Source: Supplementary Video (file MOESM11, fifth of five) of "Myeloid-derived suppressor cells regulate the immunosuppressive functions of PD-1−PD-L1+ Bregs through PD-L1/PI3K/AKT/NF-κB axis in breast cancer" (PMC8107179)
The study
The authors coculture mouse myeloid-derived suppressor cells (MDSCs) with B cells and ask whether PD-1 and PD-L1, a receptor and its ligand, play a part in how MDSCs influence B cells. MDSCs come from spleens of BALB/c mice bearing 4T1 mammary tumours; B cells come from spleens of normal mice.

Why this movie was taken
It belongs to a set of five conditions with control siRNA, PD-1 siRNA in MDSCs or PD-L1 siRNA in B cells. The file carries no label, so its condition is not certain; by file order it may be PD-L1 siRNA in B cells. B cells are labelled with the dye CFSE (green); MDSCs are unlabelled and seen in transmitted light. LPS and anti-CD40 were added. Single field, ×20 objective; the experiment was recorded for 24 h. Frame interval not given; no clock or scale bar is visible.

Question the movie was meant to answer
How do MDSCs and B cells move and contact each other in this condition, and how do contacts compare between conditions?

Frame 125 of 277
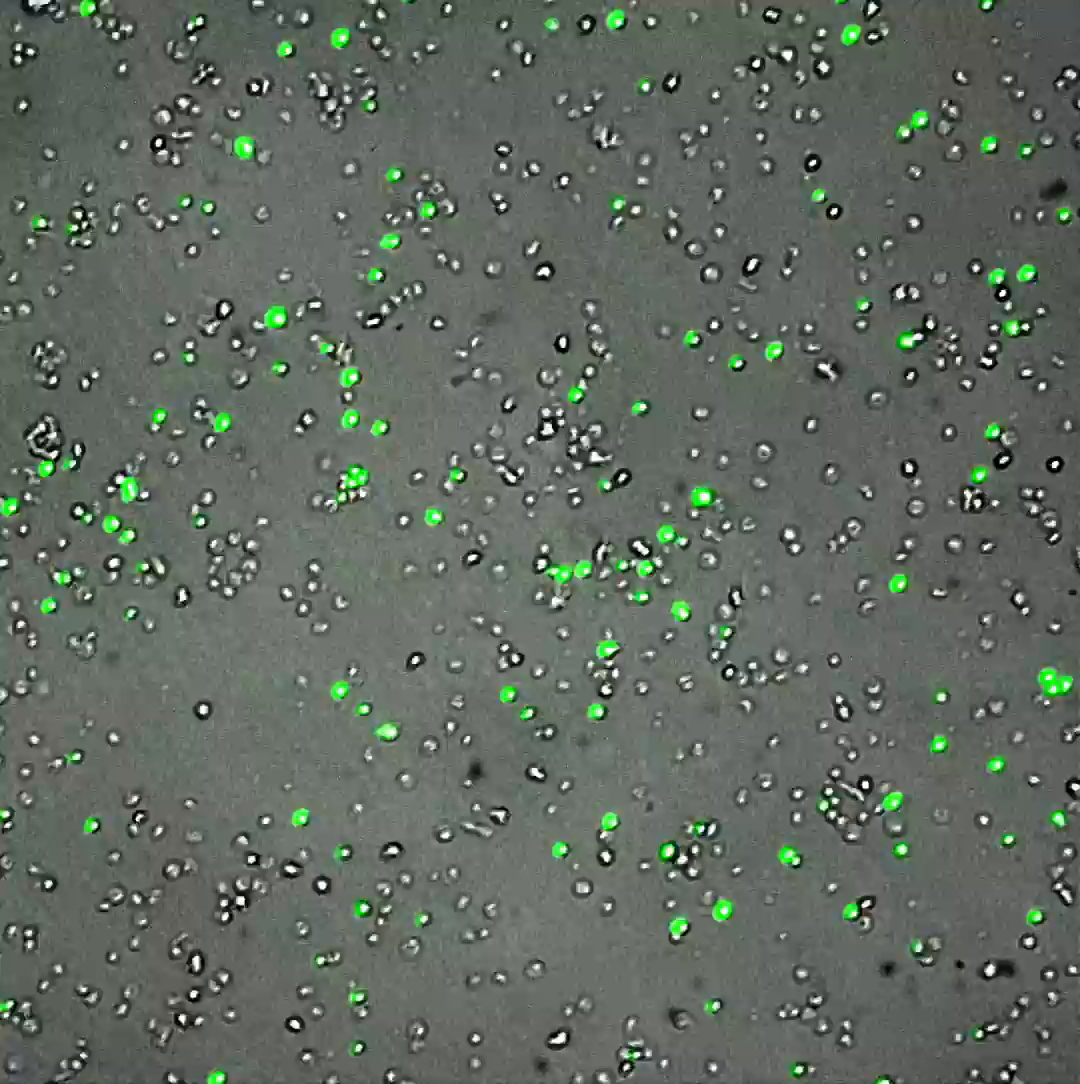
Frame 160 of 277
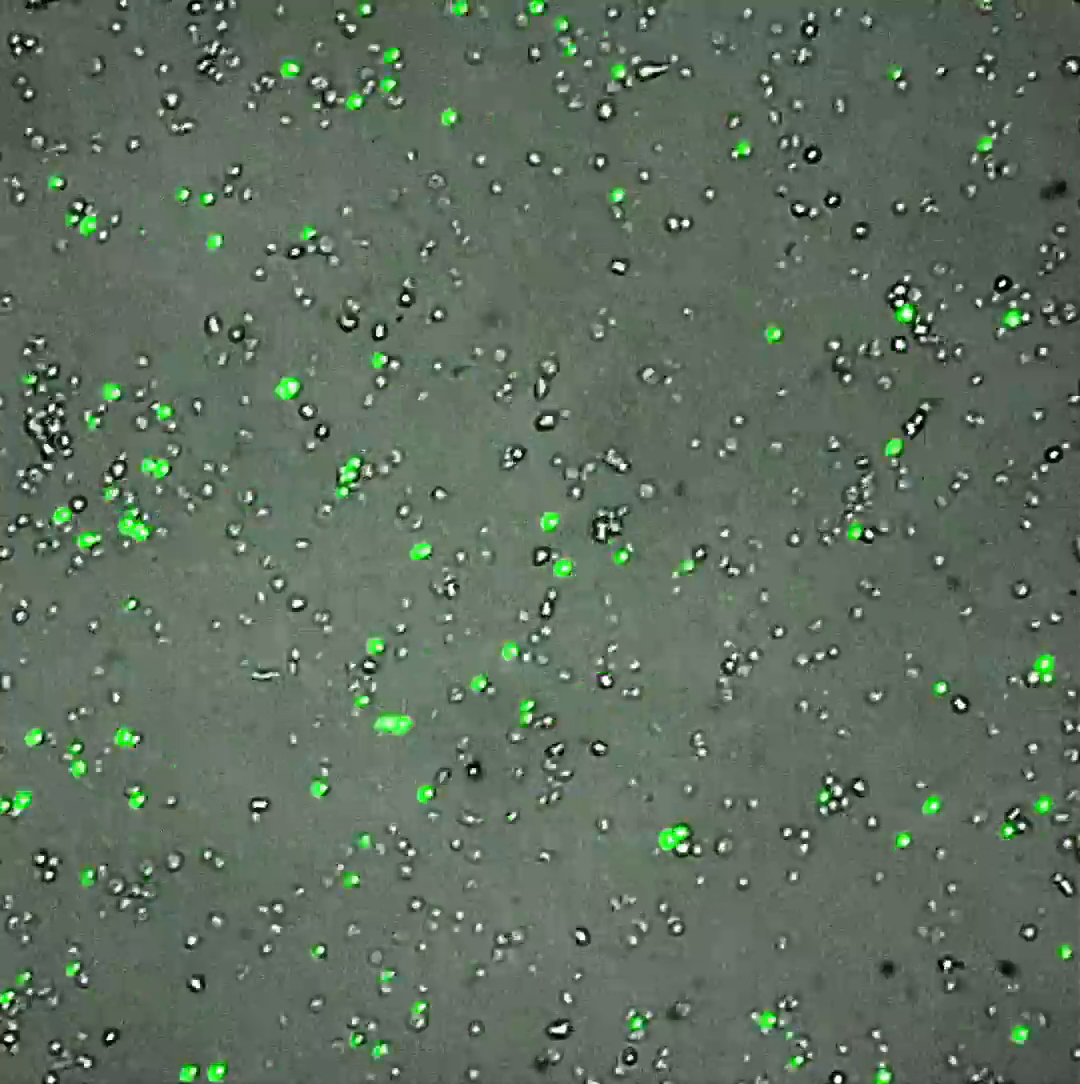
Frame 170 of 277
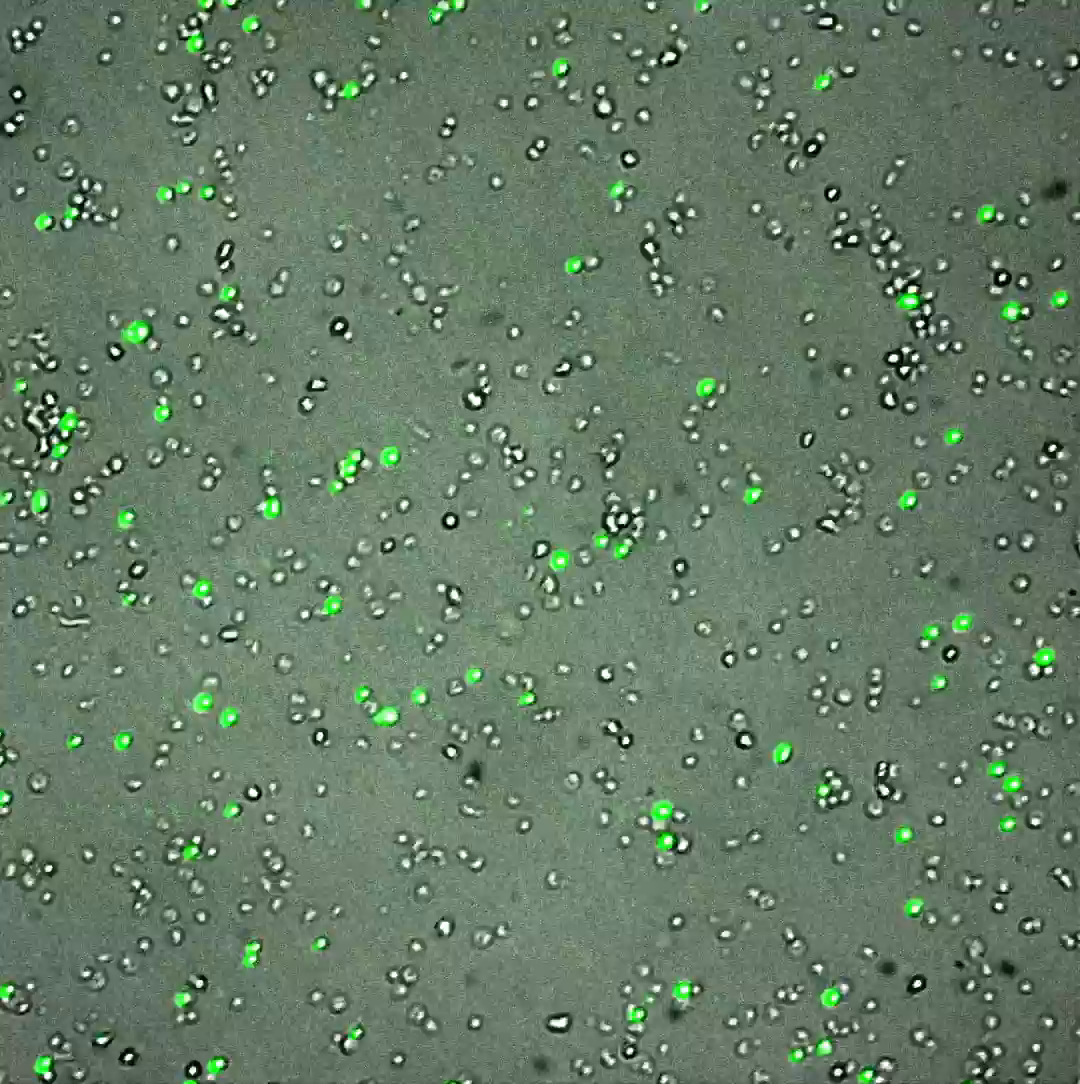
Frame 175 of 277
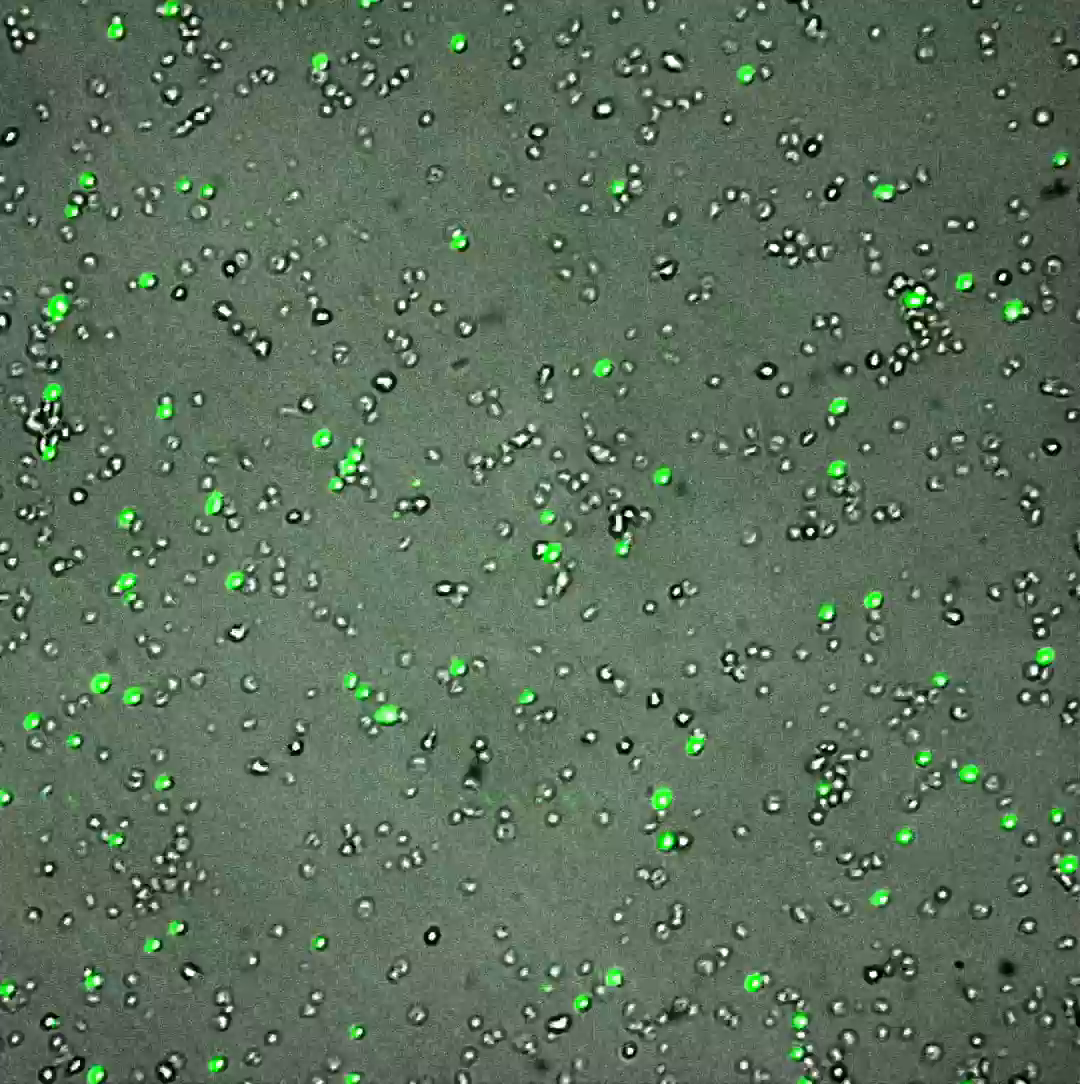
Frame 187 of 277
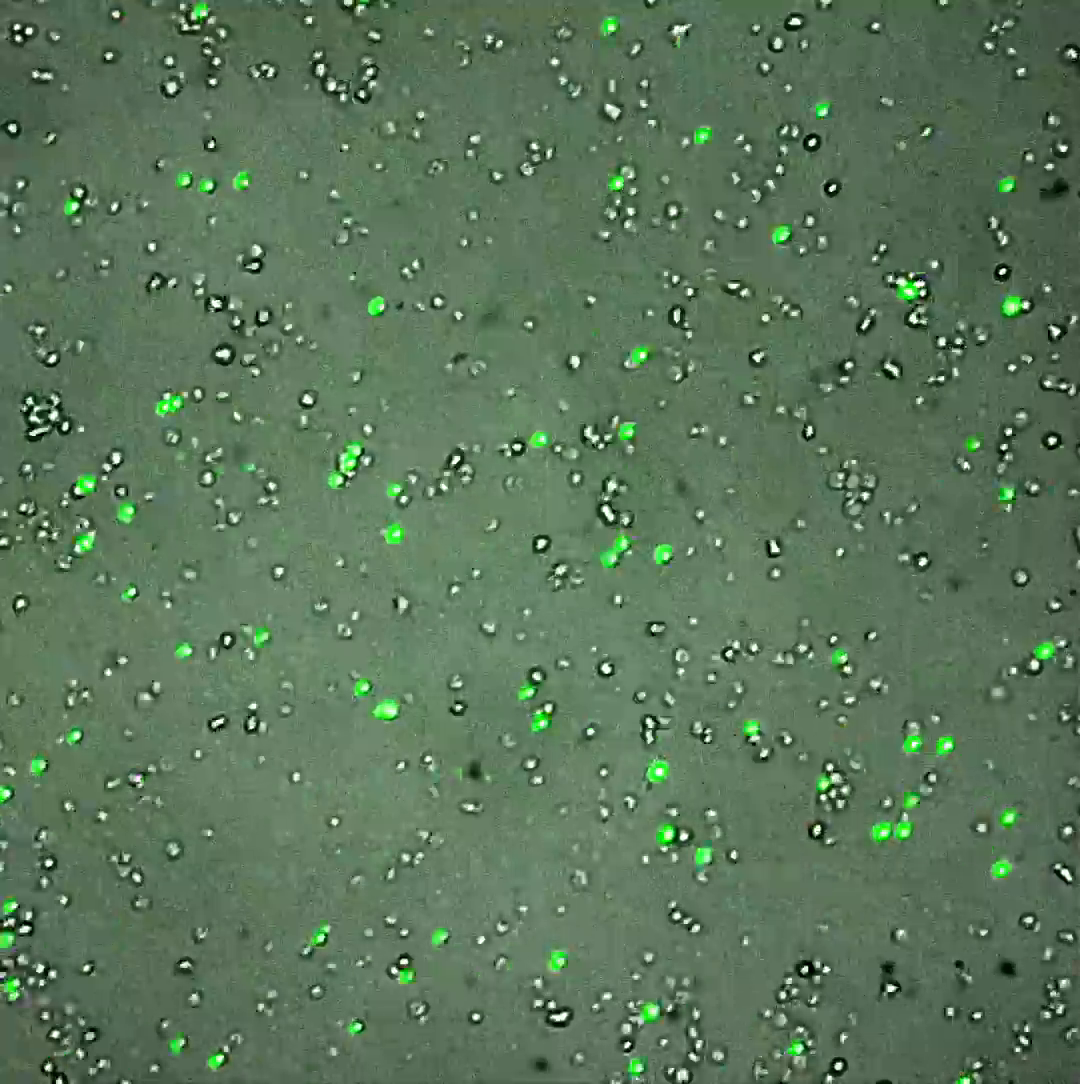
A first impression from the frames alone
One CFSE-labelled cell migrates across, and perhaps against, the stream after circling another B cell. Seen: while most cells are swept along, this large cell approaches the resident B cell, moves around it (about 148-168), parts on the cross-stream side and continues slowly across the flow (about 170-212). Flow-driven slipping does not explain the cross-stream path. The upstream step (about 204-220) is less secure: passing B cells overlap it there, and it lies farther downstream again by 228, so identities could have been swapped. Known: some mouse B cells, including marginal-zone cells, can migrate upstream. Inference: a rare motile B-cell subset, a carrier cell underneath, or a CFSE-labelled non-B contaminant.

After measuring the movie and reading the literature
One labelled cell moves against drifting cells
In a dish where loose cells slowly drift left, one of 278 tracked dye-labelled cells settled, slid round another labelled cell, moved far across the drift and then briefly against it before slipping back, which is best read as ordinary slow crawling, although a ride on an unseen cell is not excluded.

What cannot be tested comes first. The movie has no marker for cell type, no view beneath the cell, no clock and no adhesion block. Cause and identity are therefore inferred; the path is seen.

Loose cells in this dish slide slowly left while others are fixed to the glass. One of 278 long green tracks, a large bright cell, does neither. After removing repeated frames (about 111 distinct images of 277) and correcting for drift, it first travels with the stream (97-107), then slows, creeps to the resident green cell and passes around it in contact (152-169). From 169 to 202 it goes 79 px almost straight across the stream. From 202 to 222 it goes 45 px against it, while 0 of 17 steps of tracked passers nearby go that way. It then slips back 67 px, mostly in two jumps, and is gone from its place by 267.

The first reader feared an identity swap at 204-220. The overlapping passers can be followed in and out along the stream, and the large ringed cell remains. Nearby fixed cells stay put. Its cross-stream range is the largest of 95 slow tracks and its upstream excursion the second largest of 278. The observation stands, for one cell and one episode.

The explanation is less firm. A persistent, turning path suggests slow active crawling (about 60%). But the cell is almost round in the cross-stream run (aspect ratio 1.11, below the 1.21 of free cells of similar size), and its longer outline in the upstream run (1.34) is within the range of free cells. Two passing cells also touch it just as it turns. A hidden carrier (about 22%) thus remains a serious rival: an unlabelled cell goes upstream by itself in this movie, although no unlabelled blob stays at a constant offset. A labelled contaminant is possible, since B cells were >93% pure.

Sensing of flow is not needed. Assuming 24 h of recording and usual cell size, the stress is about five orders below that which turns marginal-zone B cells upstream; those cells wander in all directions without flow. One heading of a wandering path can point upstream.

No clean repeat was found: the five MOESM9 tracks inspected are mixed with clusters, MOESM8 has a weak stream, and two movies are still. The paper counts contacts in Fig. 3b,c and describes no migration. What remains is a single example of a known kind of leukocyte behaviour, of low interest.

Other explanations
1. Unlabelled carrier beneath it, about 22%. For: round outline of the green cell; an unlabelled elongated cell moves upstream alone in this movie, (743,360)->(789,353), frames 179-197; carried green cells appear in MOESM9. Against: no unlabelled blob keeps a constant close offset through 172-237, but a flat or hidden cell would be missed.
2. CFSE-labelled non-B cell, about 18% (counted inside active crawling). For: B cells negatively selected at >93% purity, so 1 of 278 could be a contaminant. Against: 8% of green cells are as large; LPS and anti-CD40 enlarge B cells.
3. Passive: push by passers, tether, or local eddy, about 13%. For: two contacts at 204 and 209 coincide with the turn. Against: passers move left and the cell goes right for five further steps after them; nothing nearby moves right; fixed cells stay fixed.
4. Identity swap, under 5%: passers resolved one by one.
5. Flow-guided (LFA-1) upstream migration, about 2%: one episode, negligible estimated stress, no ICAM-1 coat described.

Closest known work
Nearest: PMC5741619 (opened, passages). Mouse splenic marginal-zone B cells on ICAM-1 spontaneously crawl about 75 um in all directions in 30 min without flow, and turn upstream at 3 dyn/cm2 but not at 1. Same: mouse splenic B-lineage motility, headings in any direction. Differs: here no described coating, far slower, one unmarked cell, tiny estimated stress. Left as new: only a single example in this coculture.
PMC10651737 (opened, passages): review of upstream migration, including marginal-zone B cells, T cells, neutrophils with Mac-1 blocked, macrophages; defined ligands and strong shear.
PMC7010256 (opened, passages): some cultured human CLL B cells polarise and those move faster than round ones. Similar as a motile minority; but here the moving cell was mostly round, unlike that.
Searches for B-blast crawling and MDSC-B coculture motility gave nothing closer.

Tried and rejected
Texture cross-correlation failed as a flow measure because anchored cells dominate; pairwise displacement of green blobs worked. A first ranking crashed, rerun in a check. Automatic tracking of unlabelled cells gave 26 of 838 tracks with >20 px upstream excursion; mislinks in the dense field mean that only inspected examples are used. My earlier statement that shape supports crawling was tested and narrowed: round in the cross-stream run, within the free-cell range in the upstream run. The contact trigger cannot be tested with one event. The suspected identity swap was tested and not supported.

